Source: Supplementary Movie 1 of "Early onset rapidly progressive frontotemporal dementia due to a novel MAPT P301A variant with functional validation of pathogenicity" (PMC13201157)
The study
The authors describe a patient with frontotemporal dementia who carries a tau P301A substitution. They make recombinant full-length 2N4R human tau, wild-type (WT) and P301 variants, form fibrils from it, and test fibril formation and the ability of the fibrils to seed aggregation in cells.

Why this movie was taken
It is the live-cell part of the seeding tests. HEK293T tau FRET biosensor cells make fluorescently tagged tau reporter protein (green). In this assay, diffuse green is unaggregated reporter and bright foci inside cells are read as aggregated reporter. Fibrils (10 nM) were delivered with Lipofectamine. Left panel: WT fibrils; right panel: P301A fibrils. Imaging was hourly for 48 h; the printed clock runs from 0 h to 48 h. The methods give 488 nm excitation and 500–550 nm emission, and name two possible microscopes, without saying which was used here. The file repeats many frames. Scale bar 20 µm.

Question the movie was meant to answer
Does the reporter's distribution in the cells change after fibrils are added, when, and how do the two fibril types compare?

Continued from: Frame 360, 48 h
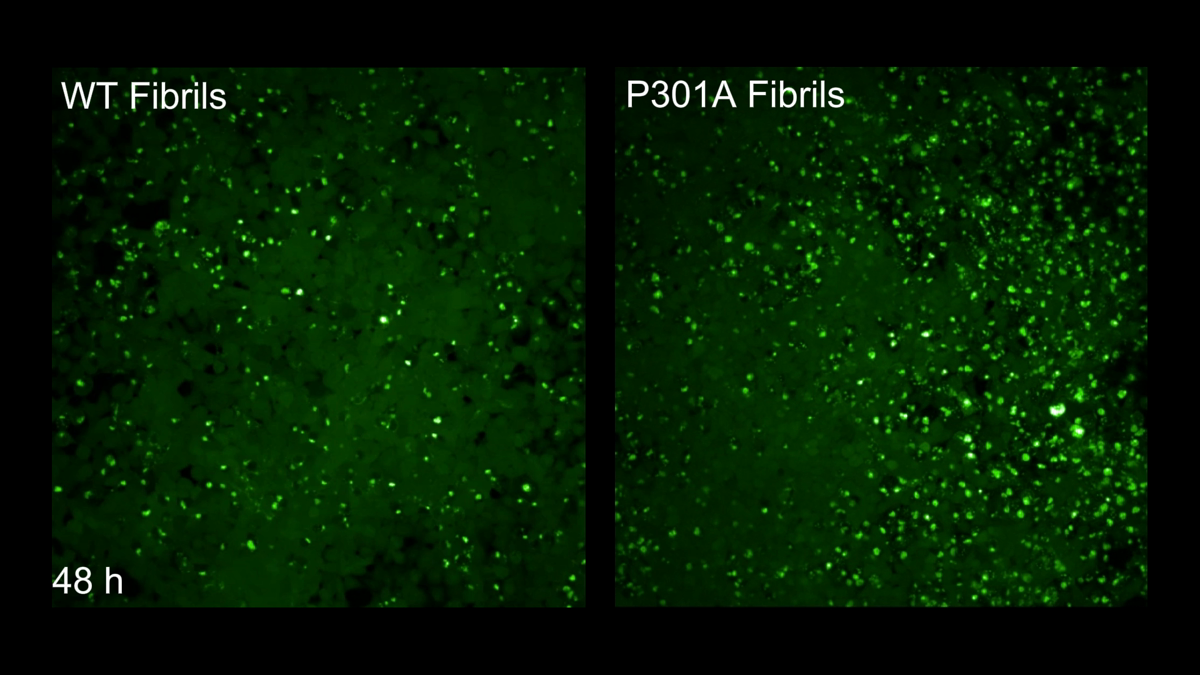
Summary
HEK293T cells keep making soluble tau reporter, and a delivered fibril end can template it into aggregates. Growth exposes further ends, and fragmentation could multiply them. At 0 h the reporter was diffuse in both cultures apart from rare pinpoints. New foci appeared in P301A-treated cells by about 1 h, and by 6 h roughly 180 were spread across the field. They increased fast until about 20–24 h (to roughly 720), then slowed and levelled off near 950 at about 40 h, while large masses persisted to 48 h. WT-treated cells stayed almost entirely diffuse until about 12–14 h, when specks in a few cells condensed into foci. Clearer foci followed around 18 h. From about 24 h the WT count rose at a nearly steady 14–16 per hour, to about 400 at 48 h, without a plateau. Both cultures retained soluble reporter and filled most of their gaps, so aggregation did not stop either population from covering the surface. Labels mark six-hour steps and linger, but the hourly images between them allow timing to about an hour, relative to the first image.

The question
Yes: the reporter shifts from diffuse to focal in both cultures, earlier and more extensively with P301A fibrils. The movie answers this clearly at the level of order and visible extent: onset differs by roughly ten hours, P301A foci outnumber WT foci at least thirtyfold at 6–12 h, about tenfold at 24 h and about 2.3-fold at 48 h. It only partly answers how much the fibrils differ. The P301A field began with more cells, although both fields were almost covered at the end. There is one field per condition, no fibril-free control is shown, and foci are not the same as affected cells. Green intensity alone also does not measure FRET, and the cause of the difference remains open.

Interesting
First, on the dense side of the P301A culture, dim patches appear around many foci between 5 and 10 h beside evenly bright neighbours. Focus number there levels off by about 20 h although reporter remains. Aggregation may be mostly cell-autonomous and set by the seeds first delivered, with little transfer between cells. Confidence is moderate to low, because cell movement hides lineages. Co-culturing seeded cells with differently tagged naive reporter cells would test it.

Second, P301A foci become densest on the side that began with the large gap, and most of the late increase occurs there. Cells at sparse edges may take up more lipid–fibril complexes, or focus-bearing cells may gather or divide there. The pattern is clear, the cause uncertain. Labelled fibrils, controlled plating density and single-cell tracking would separate these.

Third, compact foci and cells full of fine specks occur in both cultures, while the largest masses form only with P301A fibrils. These forms could reflect fibril folds, fragmentation rates or simply aggregate age. In other tau reporter cells inclusion shape roughly tracks strain (PMC6289568), but the mixture within each culture keeps confidence low here. Isolating clones, checking whether each form is inherited, and comparing protease digestion or cryo-EM structures would test it.

